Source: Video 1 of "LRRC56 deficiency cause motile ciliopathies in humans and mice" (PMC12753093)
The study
The authors sequence the exome of a patient with laterality defects and chronic respiratory symptoms who carries a homozygous frameshift variant in LRRC56 (c.148delG), examine her nasal ciliated cells, and study Lrrc56-knockout mice.

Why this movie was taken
The file has no caption. From the file order and text it is probably one of two high-speed microscopy movies used to compare nasal cilia from the patient with a normal control; which of the two samples this is cannot be told from the file. Nasal epithelial cells were collected by brush biopsy and imaged promptly, with no fluorescent marker described; grey levels are transmitted-light contrast. Single panel, no labels, clock or scale bar. The methods give a ×40 objective, 37 °C and capture at 500 frames per second. The file has 2000 frames; playback time is not real time, and the real duration is not stated.

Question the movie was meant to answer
Do the cilia on these nasal cells move, and if so, with what pattern and range of motion?

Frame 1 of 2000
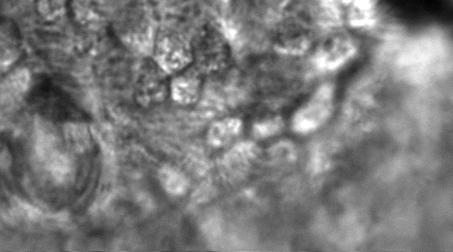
This is a clump of nasal airway epithelium, lifted off by the brush with its cells still attached to one another. Several cells keep close polygonal borders and granular interiors, while paler, rounded cells line the fold or edge of the clump. In the intact nose, each multiciliated cell carries a couple of hundred motile cilia. Inside each cilium, dynein arms on the nine outer doublets use ATP to slide microtubules past one another. Anchoring and regulated switching of the dyneins turn that sliding into a bend, and neighbouring cilia beat in coordination to move mucus.

In algae, the LRRC56 counterpart ODA8 helps outer dynein arms mature and assemble. These arms supply much of the beating power, so their loss or misplacement could leave cilia still, slow or stiff. The movie tests that output directly, though whether these cells come from the patient or the control is unknown.

Fine, roughly parallel streaks beside the rounded cells are probably cilia seen side-on or obliquely. The curved lines around the large rounded structure could be cilia too, or folded cell margins. The tissue looks cohesive, but one frame cannot separate beating cilia from motionless ones; that depends on whether these textures shift rhythmically while the cell bodies stay put.

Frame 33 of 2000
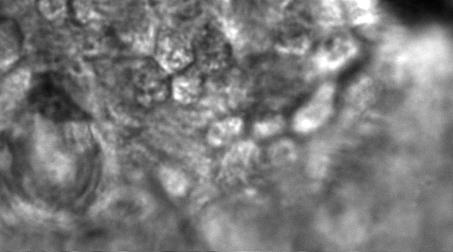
At least some cilia on this clump are moving, because the fine texture over and beside the cells rearranges while the cell bodies hold still. Just outside the row of rounded cells, the mottled fringe changes shape from moment to moment, and the streaks in the fold shift too. Toward the upper left, a straight cell border and a polygonal outline sharpen into view, although the granular cells nearby stay equally crisp. A general focus change is therefore unlikely; probably a layer of cilia swept aside and uncovered the borders beneath.

Dynein-driven bending would explain such fast local change, but this interval shows no complete stroke and return. If the repeats are even and the capture rate was kept, it spans only about 16 ms, a fraction of a normal beat of roughly 100 ms, so frequency and amplitude remain open.

The curved lines around the large rounded structure barely move, so they are more likely folded margins than beating cilia.

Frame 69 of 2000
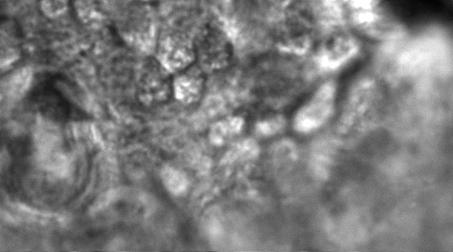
Cilia are sweeping over several parts of this clump, each group changing at its own pace while the cell bodies stay anchored. In the fold, fine parallel streaks line up early, then break into a granular texture. Below the rounded cells, a fan-like tuft loses its splayed shape and becomes oblique. Probably these are ciliary bundles bending and tilting through the focal plane, so their side-on outlines become foreshortened.

The straight cell border uncovered earlier fades again, while nearby granular cells stay crisp. That supports a moving ciliary layer over a focus change, but cannot yet give a beat period, because different stroke phases might hide the same border.

My reading of the curved lines as folded margins now looks too firm: their spacing shifts, and a slender strand appears over the adjacent dark wedge. Some are probably bending cilia, though moving cilia above could also distort fixed margins. Stroke range and sample identity remain unresolved.

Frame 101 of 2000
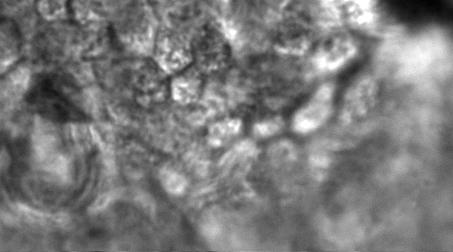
The ciliary layer over the straight border completes a cycle here, the first sign of a repeating beat rather than one-off movement. The border beside the granular cells, hidden last time, stays covered until about frame 90 and is now uncovered again. The tuft below the rounded cells has not turned back: its strands keep their oblique, nearly parallel lie and reach farther from the cells, so it is still within one slower stroke. In the fold, fine texture draws out into streaks tilted differently from the earlier ones, then breaks into a mottle while the cell borders stay sharp. Probably many cilia lie over together, side-on, then tilt through the focal plane as dynein activity switches across each axoneme.

The border is covered near frames 15 and 85, about 35 ms apart if capture timing and frame repeats hold. That would be about 28 Hz, well above the roughly 10–15 Hz usual for nasal cilia, so the border may clear twice per beat or the assumed timing may be wrong.

The shared alignment within each group suggests local coordination, but without individual tips and bases, stroke range cannot be judged, nor normal beating separated from a stiff one.

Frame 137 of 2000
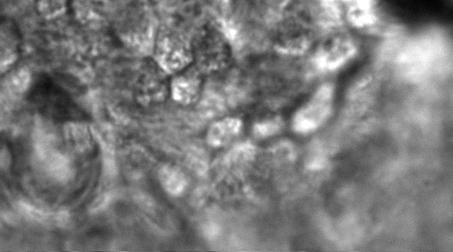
The tuft below the rounded cells is going back through its sweep: its oblique, bundled strands splay into a fan again, the shape it lost two intervals ago. The same bundle has now gone from fan to oblique and back, which is better evidence for cyclic, dynein-driven bending than loose strands drifting.

Just outside the row of rounded cells, a compact, beaded patch spreads, loses its sharp edge and becomes fine oblique streaks, while the adjacent cells stay crisp. This is probably a ciliary crown seen near end-on, its shafts as dots, then tilting toward side-on. In the fold, granular texture lines up into long streaks at about the same time, but these groups need not share a phase.

The straight border stays clear for most of this interval and only now begins to fade, so the cilia above it leave it uncovered for more than half of each cycle. That layer is already nearing the end of its second cycle while the tuft is still finishing its first, so neighbouring groups beat at different rates and no single frequency describes the clump. Individual stroke range remains unmeasured.

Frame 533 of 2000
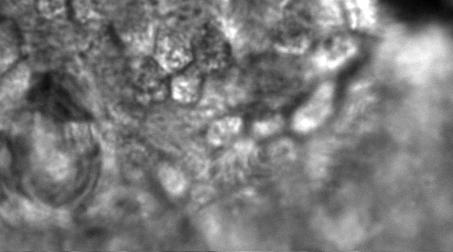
The cilia are still beating after several further strokes, and the tissue's state has not otherwise changed: the granular and rounded cells keep their borders and positions, with no sign of detachment or of the motion stopping. Each ciliary group keeps its own rate. The tuft below the rounded cells reaches out again, swings over near frame 390, lies along the row as a blurred mottle and is now splaying once more, about one and a half cycles of some 250 frames each. Over the same time the fold's cilia go through nearly three cycles of about 135 frames, and the straight border is covered and cleared about every 75 frames.

Along the lower rim of the large rounded structure, the edge jerks in and out about every 32 frames, faster than any other group. If each image is repeated four times and capture was 500 frames per second, the fold would beat near 15 Hz but this rim near 60 Hz, far above nasal cilia (mean 10.1 Hz in healthy children [PMC7545929]). If instead the file's frames themselves are 2 ms apart, the rim beats near 15 Hz, the border layer near 7, the fold near 4 and the tuft near 2 Hz, which is more plausible.

Beside the rounded structure, arcs separate and merge while short strands brighten below the dark wedge's fixed edge. Some are probably cilia, perhaps with the short strands as anchored shafts, although their small shifts could mean stiffness or out-of-focus tips.

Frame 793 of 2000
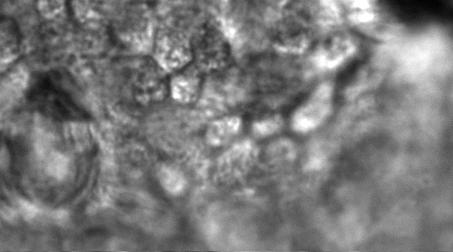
The cilia keep beating, and neither the cell layer nor the overall vigour of the motion has visibly changed. The interval holds about two beats of the fold and only one of the tuft, so it cannot reveal slow fatigue.

In the latest cycle, the fold's cilia start as long, aligned streaks, then spend most of the rest as granular texture. Probably they lie side-on briefly and tilted or foreshortened for longer. That could reflect unequal effective and recovery strokes, or just where the focal plane cuts the sweep.

The tuft below the rounded cells first reaches away from them as oblique strands, swings over within about 25 frames around frame 650, and lies arched along the row. It then loses its outline and reappears as curved strands, so these shafts bend rather than only jitter. The straight border clears three times and is clearing again at the end, about every 75 frames. That is neither once nor exactly twice per fold beat, so its cilia keep their own, faster rate.

Beside the large rounded structure, the arcs shift slightly while the short strands below the dark wedge stay rooted, more like stiff shafts or fixed surface folds than full-sweeping cilia. Its lower rim keeps jerking about every 32 frames.

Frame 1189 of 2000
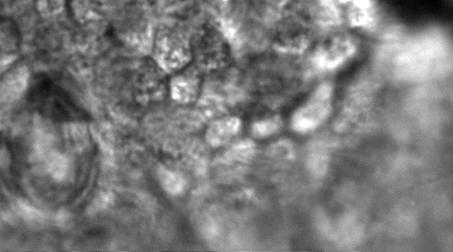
The cilia keep beating with no visible loss of vigour, and the cells beneath hold their borders and positions. The interval holds about three beats of the fold and one and a half of the tuft, so it still says little about fatigue.

In the last stretch, the fold's cilia and the tuft below the rounded cells are drawn out into long aligned strands at the same time, near frame 1090. They cannot be beating in phase, because the fold repeats about every 135 frames and the tuft about every 250; the two simply coincide here. The fold turns granular while the tuft fans out and swings over near frame 1150, and the tuft ends lying faint along the row, partway through its own cycle. The straight border still clears about every 75 frames.

Beside the large rounded structure, the shafts below the dark wedge brighten once per fold beat, each time 30 or so frames after the fold's streaks have broken up, and curved strands cross the wedge's upper slope. The shared rate and steady lag suggest these parts are coupled, either as neighbouring cilia beating out of step or because the fold's cilia rock the structure passively. The crossing strands weaken my stiff-shaft reading for this area, though the shafts below stay rooted.

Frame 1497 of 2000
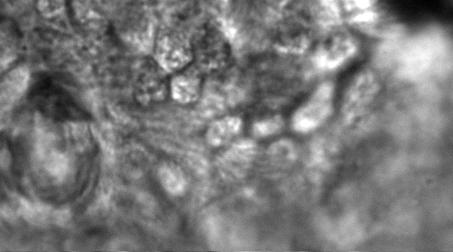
The cilia are still beating after roughly two more strokes of the fold and one of the tuft, with the cell layer unchanged beneath them and no visible loss of vigour.

In the latest cycle, the fold's cilia align into long streaks early, then turn granular while the tuft goes from strands extending away from the cells to a curved fan lying along the row. The tuft's change in direction, well over a right angle as projected, indicates a real sweep, not mere vibration, although the angle of single cilia remains unmeasured. Because the tuft needs nearly two fold beats for one cycle, the order in which these neighbours align shifts from beat to beat.

Beside the large rounded structure, the short shafts below the wedge again brighten after the fold turns granular, so that delay recurs and is less likely chance. Their bases stay rooted and the nearby arcs shift only slightly, leaving restricted motion, passively rocked folds or out-of-focus tips possible. The fold realigns after about 135–140 frames, the same spacing as before, so its rate is holding.

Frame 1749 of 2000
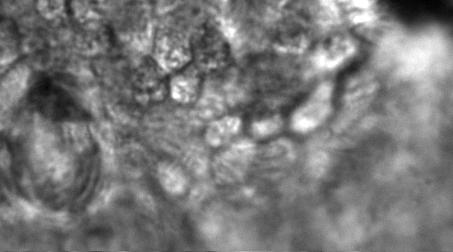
The cilia are still beating after about two more strokes of the fold and one of the tuft, with no visible loss of vigour, and the cell layer beneath them is unchanged.

The tuft below the rounded cells shows an uneven stroke. From lying along the row it returns slowly to an oblique reach, over some 50 frames, holds it, then swings over in about 30 frames around frame 1655. It stays curved along the row through the rest of the interval, a position that takes up roughly 40% or more of each 250-frame cycle. That could be a fast phase and a slow, bent phase, as in effective and recovery strokes, but the viewing angle could exaggerate the difference. The ciliary patch outside the row passes from beads to oblique streaks and back several times meanwhile, so it beats faster than the tuft.

Beside the dark wedge, the rooted shafts are brightest near frames 1565 and 1675, once the fold has turned granular, so the lag behind the fold persists. They fade less between these peaks than before, so this rhythm is weaker here. Strands crossing the wedge's slope stand out at about the same time as the later peak, leaving a metachronal delay or shared rocking possible.

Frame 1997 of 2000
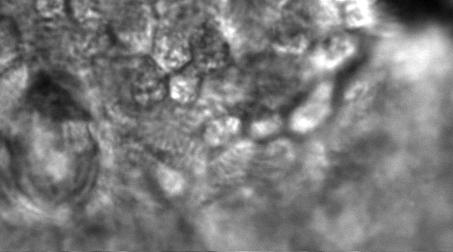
The cilia keep beating to the end of the recording, over a cell layer that has stayed intact. The tuft below the rounded cells repeats its uneven stroke: its strands return slowly, reach away from the cells, swing over in about 30 frames near frame 1905, then stay curved along the row for the remaining 80 or so. A recurring fast phase and long bent phase fit effective and recovery strokes, though viewing angle could still exaggerate the contrast.

This swing comes about 250 frames after the last one, as throughout, so the tuft beats steadily at a little over half the fold's rate. The fold's streaks outlast the tuft's extension before turning granular, as expected when the two run on different clocks. None of the groups has slowed since the start.

Beside the wedge, faint strands cross the slope while shafts and arcs barely shift. These cilia clearly move and bend, and the tuft as a whole sweeps through well over a right angle in projection. The range of single cilia, the true rate in Hz and the sample's identity remain unsettled, so the movie alone cannot show whether dynein function is normal.

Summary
Multiciliated nasal cells move mucus by switching dynein activity around each axoneme, so that microtubule sliding becomes a repeating bend. In this clump, cilia bend and tilt from start to end while the cells beneath stay attached. Each ciliary group repeats at its own steady rate: about every 32 frames at the lower rim of the large rounded structure, 75 over the straight border, 135 in the fold and 250 in the tuft below the rounded cells. None slows between the first and second half. In the fold, cilia align side-on (frames 1 and 1497) and tilt into granular texture (frames 101 and 1997). The tuft swings over in about 30 frames, then lies along the row for 40% or more of its cycle.

The kymograph, beside the large rounded structure, brightens about every 135 frames, at the fold's rate. The tuft's cycle is not an alternate fold beat: 250 frames is clearly shorter than two times 135, and its shape does not recur halfway through.

Rates in Hz are uncertain. If each image is repeated four times and capture was 500 frames per second, the movie spans 1 s and the rim would beat near 60 Hz, as would the cilia of the companion movie. That is implausible against a mean near 10 Hz in healthy children (PMC7545929). If the file's 2000 frames are themselves 2 ms apart, the movie spans 4 s and the rates become about 15, 7, 4 and 2 Hz from rim to tuft.

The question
The movie answers it partly. Many cilia move: the fold's cilia and the tuft rearrange over still cells (frames 1, 101, 533, 1497 and 1997), and the texture recurs regularly in every group measured. The pattern is regular within a group but differs several-fold in rate between groups, with a fast and a slow phase in the tuft (frames 1497–1997). Range of motion is answered only for the tuft as a bundle, whose strands turn through well over a right angle in projection; single bases and tips cannot be followed, so amplitude and stiffness are not measured. In the companion movie of similar format, the side-on cilia bend at nearly one shared rate, about 8 images per cycle, close to this clump's rim and about four times the fold's rate. Slower, uneven rates would fit a dynein defect, and a person lacking LRRC56 had dyskinetic beating with no visible arm defect (PMC11321045). However, brushing damage or chance differences between clumps could do the same, since about a fifth of ciliated edges in healthy children also have dyskinetic areas (PMC7545929). The sample remains unidentified.

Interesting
First, neighbouring groups within one clump beat at clearly different rates. Their cells could differ in dynein function, ATP or calcium, or in injury from the brush. I am confident of the rate ratios, which do not depend on the timing, but not of the cause. Many clumps from both samples, followed by dynein-arm staining of the same cells, would help.

Second, the region beside the rounded structure cycles at the fold's rate with a nearly fixed lag, although its shafts stay rooted and its arcs shift little. The granular cells also sway very slightly at this rate, so the fold's cilia may rock the structure passively; its parts brighten and darken in opposite phase rather than as a travelling wave. Cilia beating in step could also do this. Confidence is high for the coupling, moderate for rocking. Focus stacks and tracking of single shafts would separate them.

Third, the tuft's stroke is strongly uneven, with a quick swing and a long bent phase. This could be an effective and a recovery stroke, or a projection effect. Confidence is moderate, as the swing recurs in every cycle. Imaging the same bundle side-on, with a recorded clock, would give stroke angle and true frequency.

